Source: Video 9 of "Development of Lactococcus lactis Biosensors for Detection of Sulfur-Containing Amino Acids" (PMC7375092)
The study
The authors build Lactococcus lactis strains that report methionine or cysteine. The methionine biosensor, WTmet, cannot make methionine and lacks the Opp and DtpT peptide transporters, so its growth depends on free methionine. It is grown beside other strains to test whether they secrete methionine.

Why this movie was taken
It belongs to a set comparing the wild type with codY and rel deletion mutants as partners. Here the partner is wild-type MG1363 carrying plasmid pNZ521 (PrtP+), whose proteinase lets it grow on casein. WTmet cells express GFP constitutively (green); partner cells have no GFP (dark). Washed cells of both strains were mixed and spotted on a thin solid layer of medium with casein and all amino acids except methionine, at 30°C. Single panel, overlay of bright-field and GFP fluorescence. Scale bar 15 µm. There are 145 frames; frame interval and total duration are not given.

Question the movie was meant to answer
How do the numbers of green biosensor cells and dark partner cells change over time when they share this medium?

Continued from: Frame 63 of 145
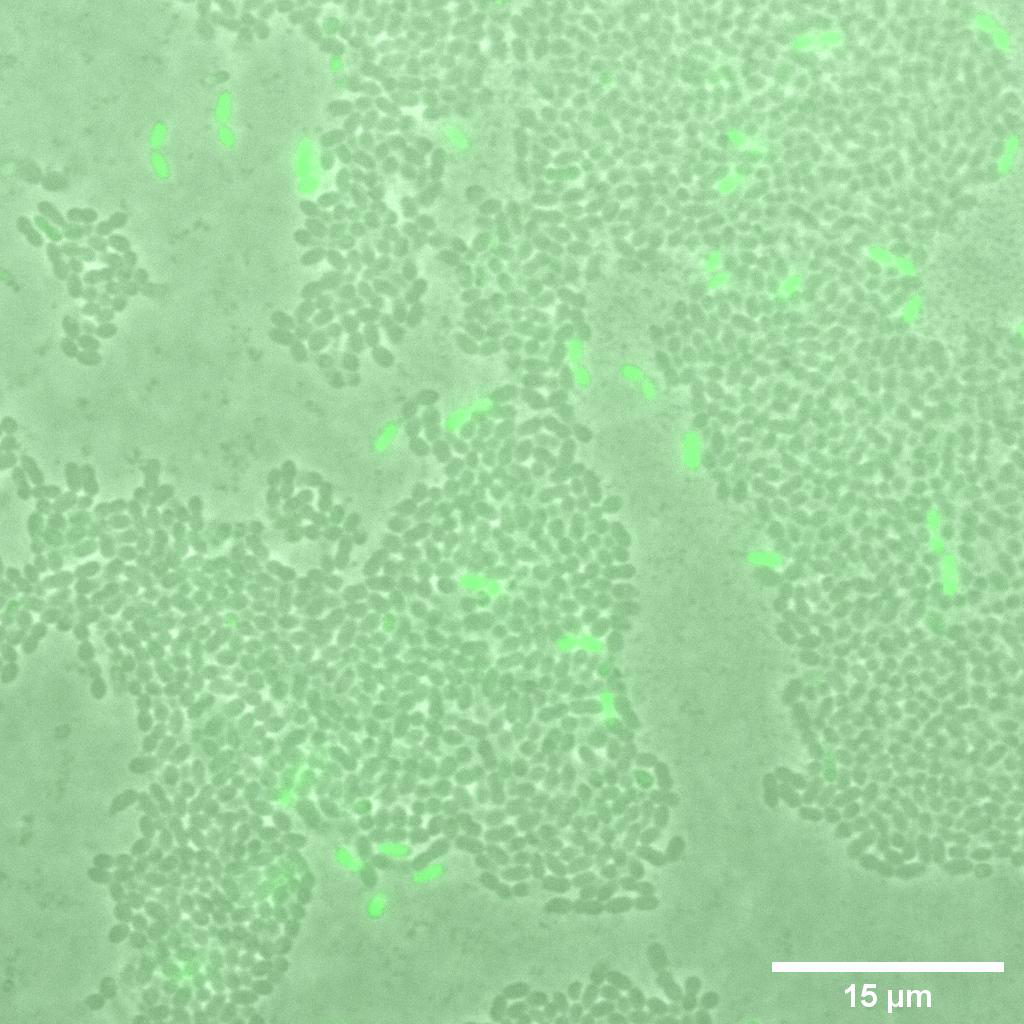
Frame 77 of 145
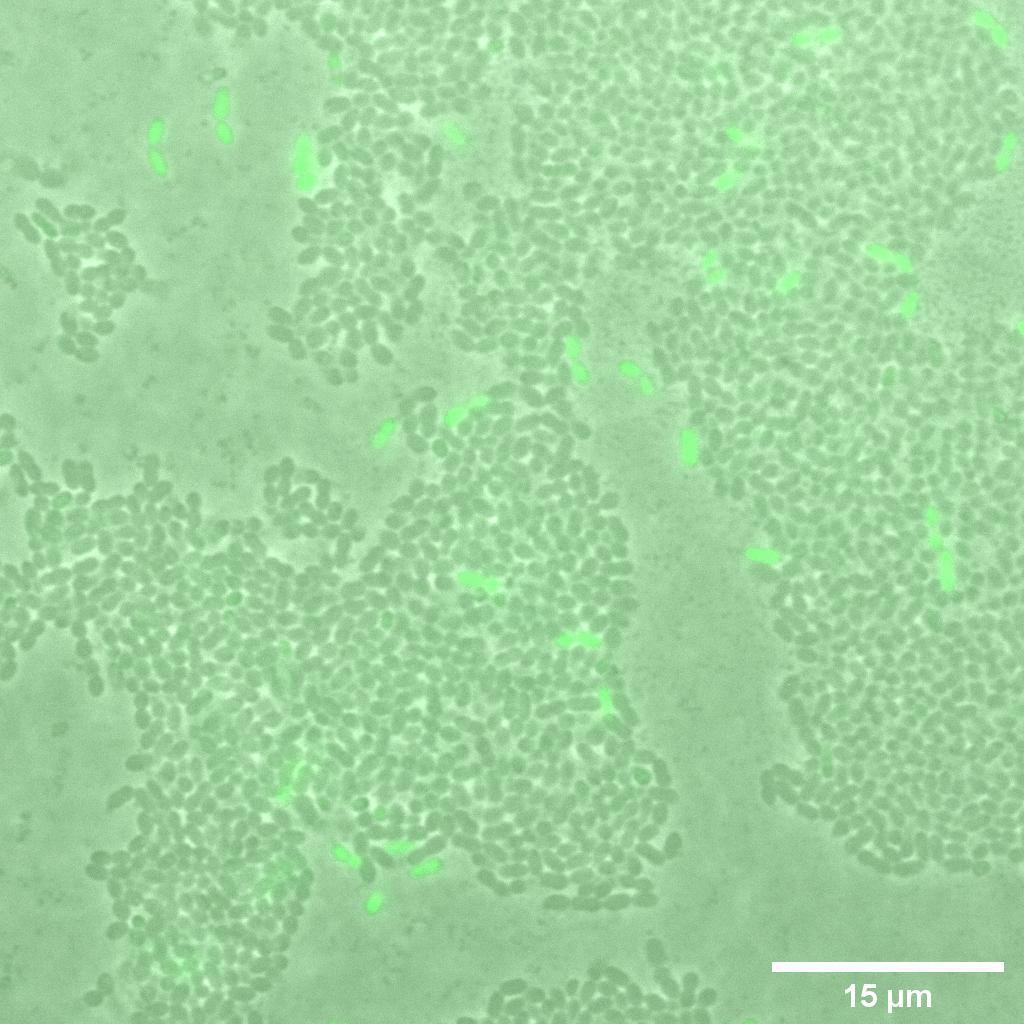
Both strains remain at standstill, so the shared arrest has become a stable state. MG1363 colonies, including the small separate one with free space around it, keep their cells and outlines, and the WTmet singles and pairs gain no clear new member. The few-pixel shift shared by all cells is stage drift, not growth. Even the jostling of embedded WTmet cells has nearly ceased, as expected once partners stop elongating.

The remaining activity is the faint fluorescence in scattered cells among the partners. More join one at a time, including one near the top of the central colony and another near its lower edge. The earlier ones remain detectable but have generally dimmed, often to about half, and an elongated cell in the left part of the sheet lights up early in the interval and then pales. This abrupt, unsynchronised onset followed by gradual fading fits individual cells becoming damaged or changing metabolically better than WTmet division. Autofluorescence is still my guess, and without a viability marker death is unproven.

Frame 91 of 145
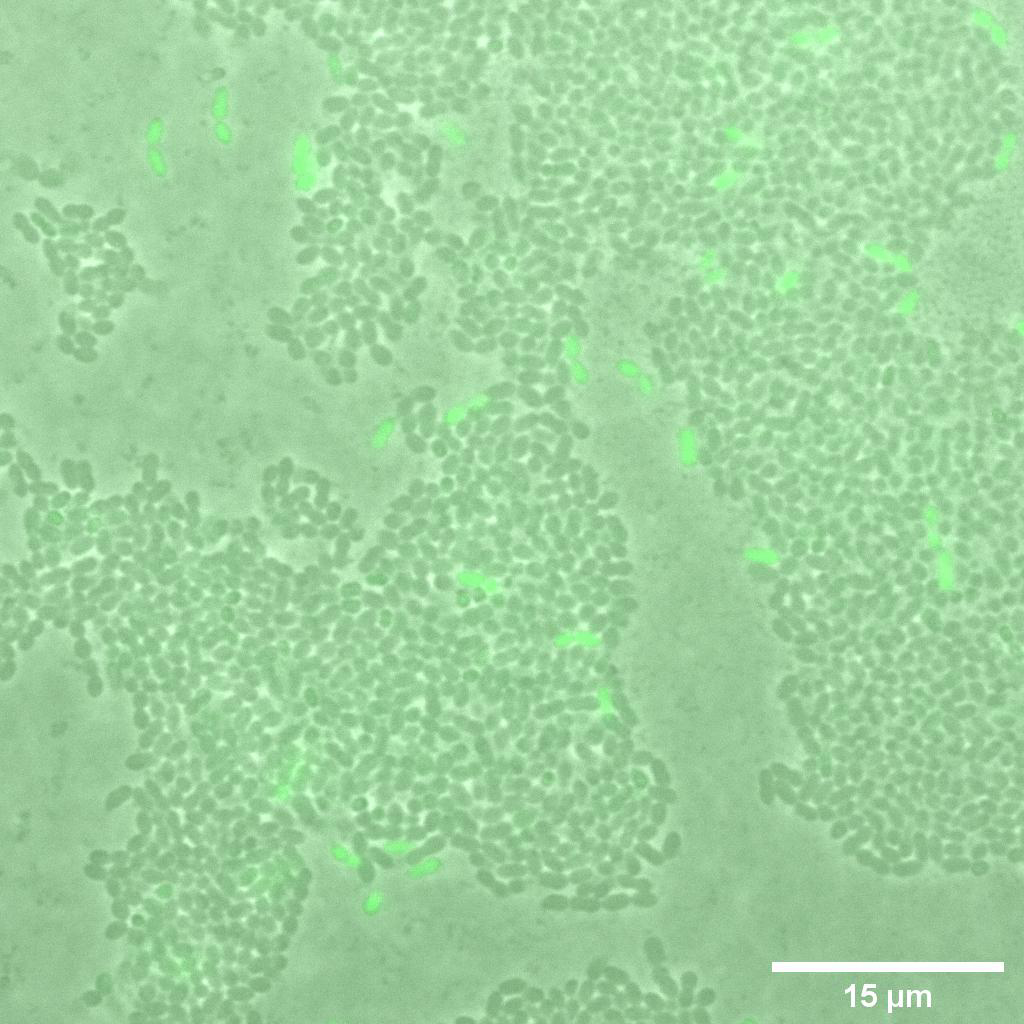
Both strains stay arrested, and single-cell changes now continue without any population growth. MG1363 colonies keep their outlines, including the separate one with room to spread, and the traceable WTmet singles and pairs gain no clear new member.

The faint fluorescence among partners turns over cell by cell. Two small cells beside the embedded WTmet pair in the central colony light up early and persist, and others follow in the left sheet and upper strand. Meanwhile the earlier fluorescent cell in the separate colony and some in the right-hand sheet pale. A signal that appears and then fades in a stationary cell argues further against WTmet division. It probably reflects a temporary metabolic change, or damage followed by loss of contents.

If some partners are lysing, they could release methionine, yet even adjacent WTmet cells do not resume growth. The amount may be too small, or the shared arrest may prevent a response. Several WTmet cells look slightly dimmer, possibly from bleaching or focus, so GFP loss is uncertain.

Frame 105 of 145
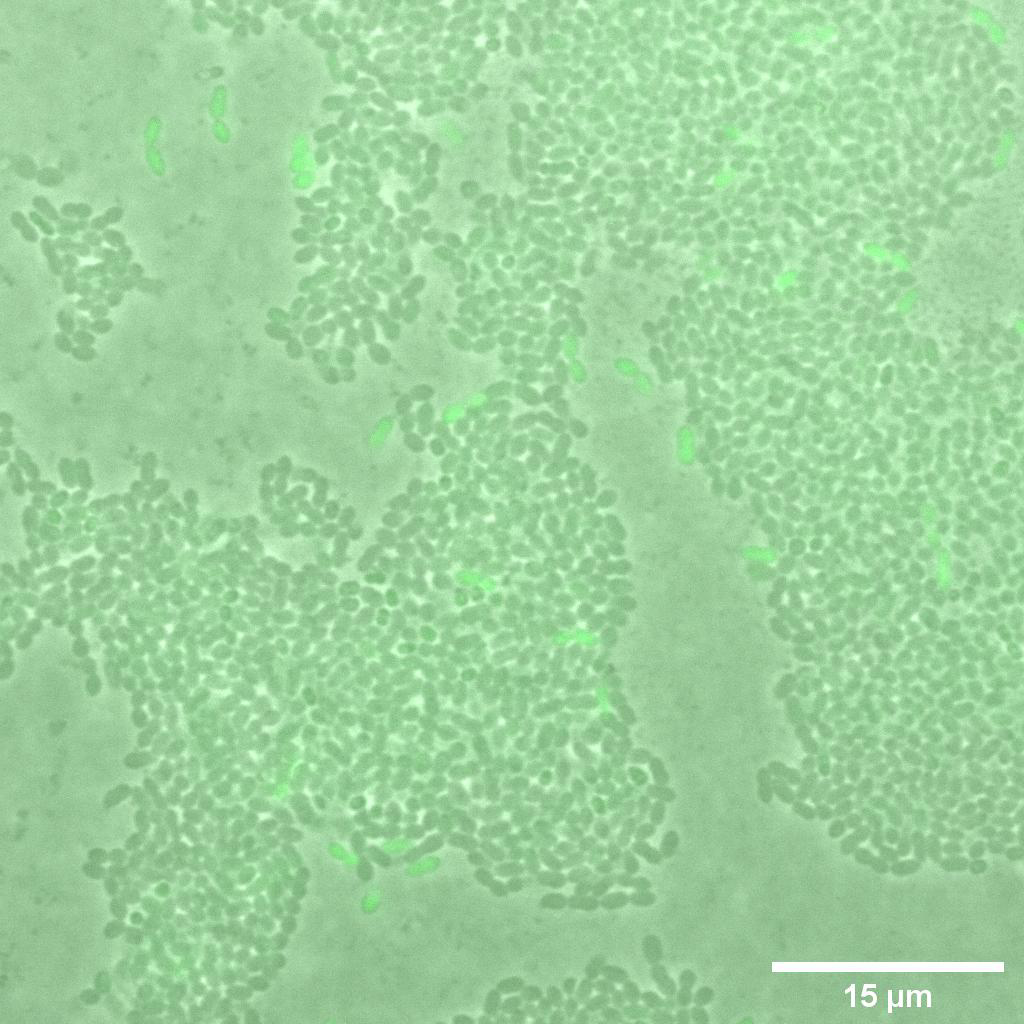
Both strains remain arrested, but WTmet is now clearly losing GFP signal. Almost every WTmet cell fades, mostly in the last several frames, losing roughly a third of its signal above the medium while the bright-field background stays level, so reduced contrast is not the cause. The isolated pairs in open medium keep sharp outlines, so neither overgrowth nor loss of focus explains it, and because no cell divides, neither does dilution. Intact outlines also argue against wholesale lysis.

Bleaching by repeated exposure could contribute, but the loss is uneven: in the right-hand sheet one embedded pair nearly disappears and a cell at the sheet's inner edge dims strongly, while a neighbour stays bright. A falling cytoplasmic pH is a plausible addition: many GFPs fluoresce less at low pH, and lactococci that have run out of energy in acid can no longer hold their cytoplasm near neutral. Slow leakage or proteolysis is also possible; none is measured here.

As WTmet fades, the partner sheets as a whole gain a faint diffuse fluorescence over the open medium, beyond the scattered single cells. It may be autofluorescence spreading through the starved population or released GFP, though the rise is small. Late WTmet counts based on brightness would therefore underestimate cells that are still present. MG1363 colonies keep their outlines, including the separate one.

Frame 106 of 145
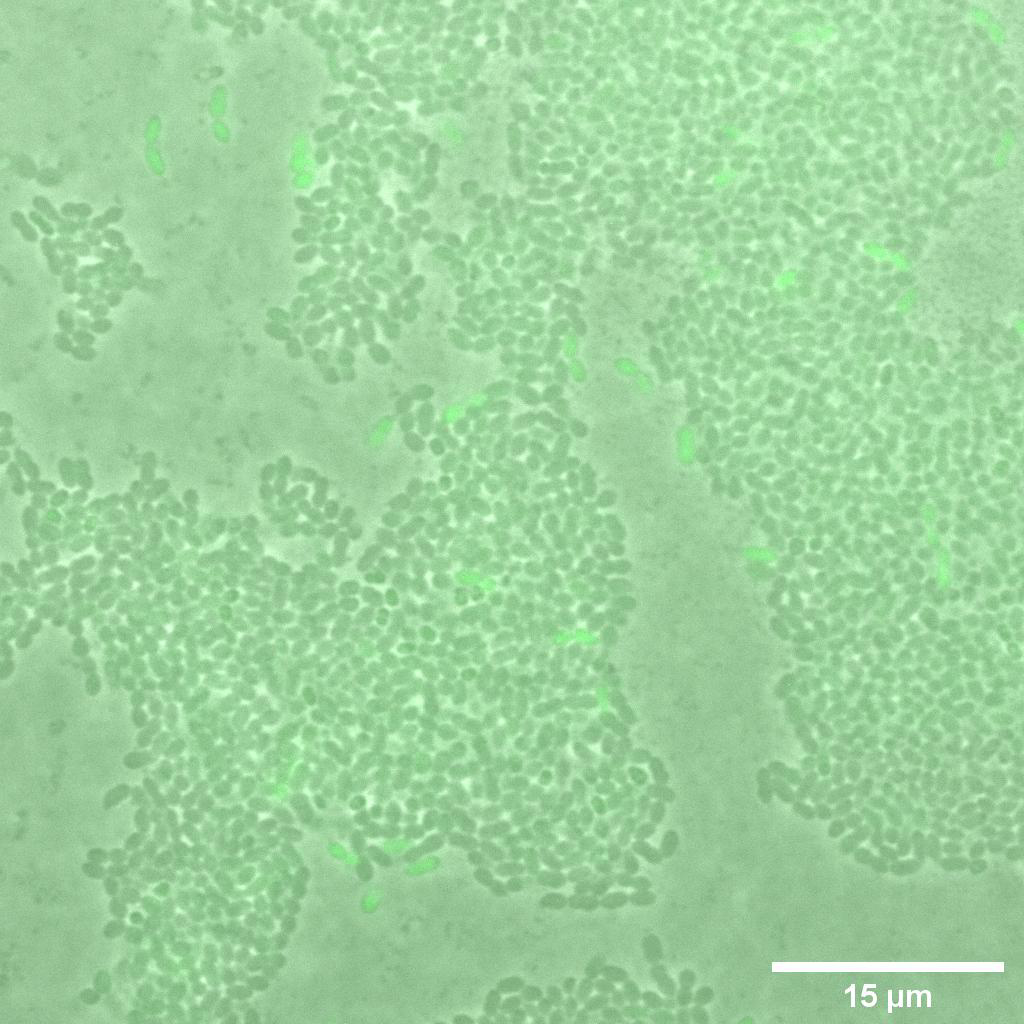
Neither strain visibly changes over this single step, so the shared arrest continues. MG1363 colonies keep their margins and packing, including the small separate colony with open space around it. Every traceable WTmet single or pair stays in place with no new member, whether it lies in open medium, at a colony edge or embedded among partners. Even WTmet cells in direct contact with the large partner sheets remain undivided, so there is still no growth response to any methionine those partners might release.

Many WTmet cells look slightly paler again. The bright-field background is level over this step, so this small drop continues the real fading of GFP rather than a loss of contrast, and the faint fluorescence of the partner sheets narrows the difference between the strains a little further.

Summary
The system tests one-way feeding. MG1363 PrtP+ can digest casein and import peptides; WTmet cannot use those peptides and needs free methionine. Real times are unknown, so I use frame numbers.

At frame 1 both strains are sparse singles, pairs and short chains. By frame 15 the partner forms microcolonies, while WTmet cells mostly enlarge or finish one division, probably on internal or carried-over methionine. Through frame 31 partner colonies merge into packed sheets that push, turn and sometimes overgrow WTmet cells, which add almost no members.

From about frame 30 the medium brightens and turns granular, and partner growth slows and stops by about frames 35–37, even in a small colony with open space. Acid coagulating the casein would explain both, but pH is not measured. From then on neither strain grows. From about frame 50 scattered partner cells light up faintly and then fade. WTmet GFP declines slowly, then clearly after about frame 98 without any change in bright-field background, while the partner sheets gain a faint diffuse signal. From frame 107 to the end the green channel jumps to near saturation, probably an imaging or display change because similar jumps come and go in companion movies; GFP is unreadable there, but bright-field shows no further growth.

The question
Partner cells in view multiply from roughly 90 at frame 1 to about 390 at frame 15 and 1,400 at frame 29, then plateau by about frames 35–37. WTmet rises only slightly, from about 60 to 70, as singles become pairs, then stays nearly constant, so its share falls from over a third to about a twentieth. These automated counts are approximate, because constricted cells can count as two and the field drifts.

The movie answers the question clearly for relative numbers, though overgrowth, field edges and fading make exact late counts unreliable. It supports the inference that the wild type releases too little methionine to sustain WTmet: WTmet arrests while the partner is still growing, even beside partners, and in companion movies with codY or rel mutant partners WTmet does form colonies. However, no methionine-fed control on this layer is shown, and after about frame 35 general conditions may restrain both strains.

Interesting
First, the medium changes as growth stops (frames 30–37). Companion casein movies with the dense partners SK11 and rel brighten similarly; the sparser codY movie and a casein-free one do not. Acid coagulation of casein, which occurs near pH 4.6 (PMC10048486), is a good candidate, with moderate confidence. Map pH, add buffer, sugar or amino acids separately, and repeat without casein.

Second, scattered partner cells become faintly fluorescent from about frame 50, each abruptly and then fading over some tens of frames. This could be autofluorescence from metabolic change or death; I am sure of the turnover but not of its cause. Image MG1363 alone with a viability dye and spectral detection.

Third, WTmet cells persist undivided while GFP dims unevenly between neighbours (frames 77–106), many keeping intact outlines. They may be starved but viable, with GFP affected by acidification, bleaching or leakage. Confidence is high for arrest and for real GFP loss, low for mechanism. Vary light dose, use a pH-insensitive reporter, then supply methionine in fresh medium and score regrowth.

